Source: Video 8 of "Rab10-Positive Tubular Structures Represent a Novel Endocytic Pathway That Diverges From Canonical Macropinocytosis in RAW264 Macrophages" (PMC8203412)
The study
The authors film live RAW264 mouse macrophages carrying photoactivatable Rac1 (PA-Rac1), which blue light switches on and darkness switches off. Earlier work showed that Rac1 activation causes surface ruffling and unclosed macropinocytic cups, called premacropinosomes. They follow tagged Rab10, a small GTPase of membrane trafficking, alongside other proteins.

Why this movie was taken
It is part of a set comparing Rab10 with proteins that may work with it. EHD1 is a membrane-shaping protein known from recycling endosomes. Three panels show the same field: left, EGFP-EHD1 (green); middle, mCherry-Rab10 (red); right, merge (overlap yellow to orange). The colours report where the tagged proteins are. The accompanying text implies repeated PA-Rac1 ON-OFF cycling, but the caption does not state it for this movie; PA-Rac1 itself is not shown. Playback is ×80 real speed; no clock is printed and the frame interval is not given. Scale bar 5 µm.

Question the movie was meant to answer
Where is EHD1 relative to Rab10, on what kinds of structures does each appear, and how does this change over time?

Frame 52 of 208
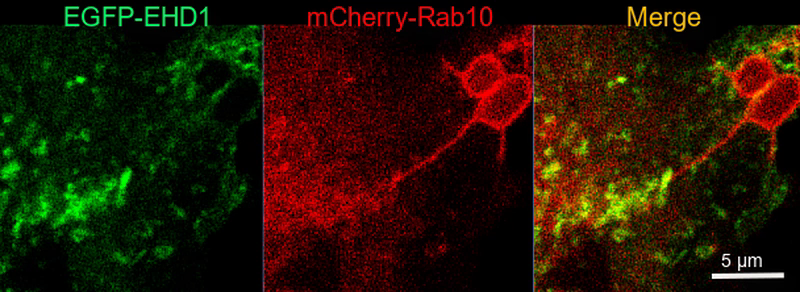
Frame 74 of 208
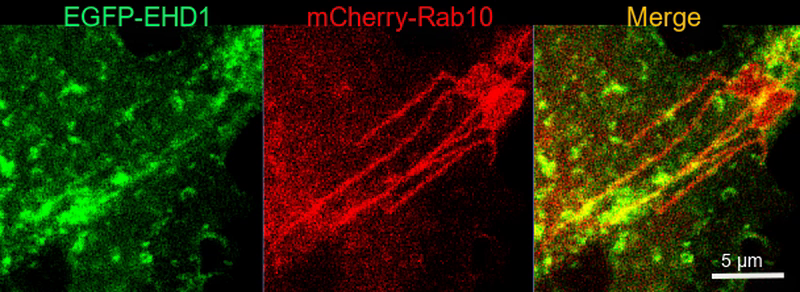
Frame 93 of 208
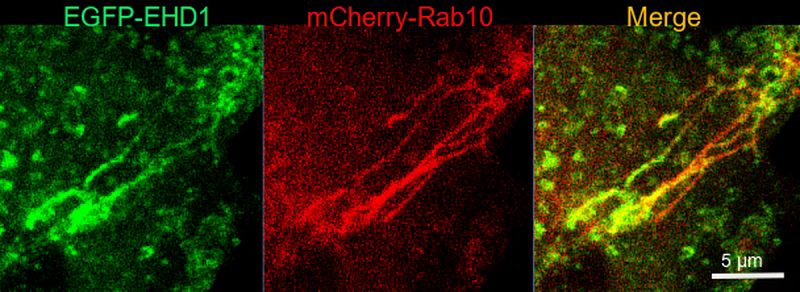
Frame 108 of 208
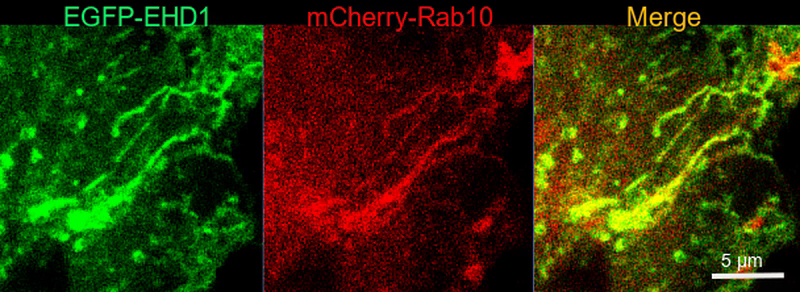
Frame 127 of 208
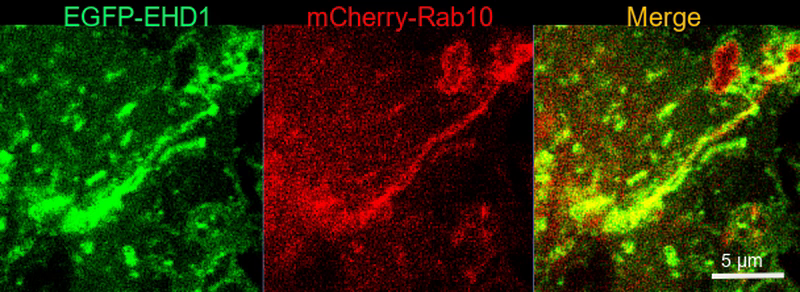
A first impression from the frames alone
A mid-shaft EHD1 spot marks where the tubule will later end, and EHD1 then fills outward from that new end. Seen: at 71-77 Rab10 continues inward past a short EHD1-positive stretch. By 83 the tubule ends close to that stretch; by 93 its end is a thick EHD1 body, and by 106-108 EHD1 runs almost to the old compartment. This end lies well away from the deep cluster, so loading need not start by contact with it. Inference: EHD1 may nucleate locally, fix a cut or retraction stop, and then spread along the remaining shaft.

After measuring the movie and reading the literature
EHD1 loads a tubule from its inner end
On one membrane tubule in one live macrophage, the membrane-shaping protein EHD1 appeared as a spot near the growing tip; the tubule overshot, shortened to end a little past the spot, and EHD1 later covered the rest of the tubule back towards the cell edge, while whether the spot caused any of this is untested.

Whether an EHD1 spot predicts or sets a tubule's end needs many tubules and a perturbation; neither is available, as EHD1 is labelled in one movie. What follows is one full event and one partial repeat.

EHD1 is a membrane-shaping protein that the source authors suggest Rab10 recruits to help tubules bud. The first reader's description of the upper tubule is largely right. The 208 frames contain 56 distinct images, and the display brightens abruptly between frames 73 and 74, so I compared each tubule with its flanks in the same image.

The tubule reaches 4.5 µm from its kink at frame 67, with an EHD1 spot at 4.0 µm, just behind the tip. No strong spot was there in frames 29-59. The tip runs on to 7.9 µm at 74 while the spot stays at 4.0-4.6. By 78 the tubule ends at 5.4 µm, regrows to 6.1 at 82, and holds at 4.7-5.1 from 86 to 108. EHD1 occupies the inner part through frame 97, then reaches near the kink at 101-108 while Rab10 does not rise. The spread takes one or two images and the base brightens early, so a steady front is not shown and filling from both ends remains possible.

The causal story is weaker. The end settles inward of the spot and no cut fragment is seen. Tubules in movie 5 shorten to blunt ends without tagged EHD1. An equally strong spot falls on 2-6% of dummy paths. Loss of focus is unlikely because a neighbouring tubule keeps its inner stretch.

When the first tubule fades, its inner EHD1 body remains, and at 134-142 a fresh Rab10 tubule reaches it. Its EHD1-poor shaft is filled by 149, with a clear gradient towards the body only at 146. This repeat shares the site, my path was drawn through the body, and the tubule later extended past it, so it supports loading after contact, not an end mark. Figure 5B shows the contact without comment. An earlier tubule also came close to an EHD1 rod, then passed it.

My reading, for this one tubule, is a local start near the inner end followed by mainly outward coverage (about 0.6). Discrete nucleation and growth is known with purified EHD1. I did not find this order, or a leftover body met by a second tubule, reported in live cells. Fast three-dimensional filming of many tubules with endogenously tagged EHD1 would decide it.

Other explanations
1. The tubule met an independent EHD1 vesicle. About 0.3. For: equally strong spots lie on 1.8-5.9% of dummy paths, and at frame 67 a random point has a 12% chance of lying within 0.62 µm of a peak as strong. Against: no strong spot before arrival, and the patch lengthens along the tubule.
2. The inner stretch left the focal plane. About 0.15. For: single plane. Against: the neighbouring tubule keeps its inner stretch in the same images, and the end regrows at 82.
3. Cut at the spot. About 0.1. For: a fragment could leave between images. Against: no inner fragment seen, regrowth, and the end lies beyond the spot.
4. Ordinary shortening, EHD1 not setting the stop. About 0.6 for the stop itself. For: movie 5 tubules shorten to blunt ends without tagged EHD1. Against: endogenous EHD1 is unknown there.
5. Display step or bleed-through. About 0.05 for the spatial pattern. For: the step is real. Against: shortening, end body and filling come after it, and shafts bright in Rab10 but poor in EHD1 exclude simple bleed-through.
6. Loading from both ends or all along, with a thicker end giving a false direction. About 0.3. For: abrupt spread and early base signal. Against: at 78-97 the outer 3 µm is 0.3-0.9 against 1.6-2.5 for the last 2 µm.

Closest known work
Nearest: PMC6281616 (opened at passages): purified EHD1 nucleates at discrete sites on membrane tubes, bulges them and grows along the tube. Same: discrete start and growth along a tube. What is left as new: the sequence on a Rab10 tubule in a live cell, the position relative to a shortening end, and a leftover body reached by a second tubule.
PMC4214196 (opened at passages): EHD1 with MICAL-L1 and GRAF1 in recycling-tubule vesiculation; no order of loading along a live tubule in those passages.
PMC7511005 (opened at passages): EHD4 helps recruit EHD1 to endosomes; no along-tubule dynamics there.
PMC13282721 (review, opened at passages): no end-first loading found there.
PMC9741607 and PMC4894640: search abstracts only, not opened.
PMC8203412 (source, opened): co-localisation only.

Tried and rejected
A panel offset of 266 px was wrong; 270 is measured and used afterwards. A check failed and was rerun as a check. 'The spot fixes the stop' is unsupported: overshoot, regrowth, an end inward of the spot, n = 1, and a tubule that passed its rod. 'Cut at the spot' lacks a fragment. Brightest-pixel tracking at frames 104-119 jumps along the filled tubule and is not used as a body position. Chance tests were chosen after seeing the events and are not confirmatory. A kymograph of the middle tubule and a count over all tubules were not made.

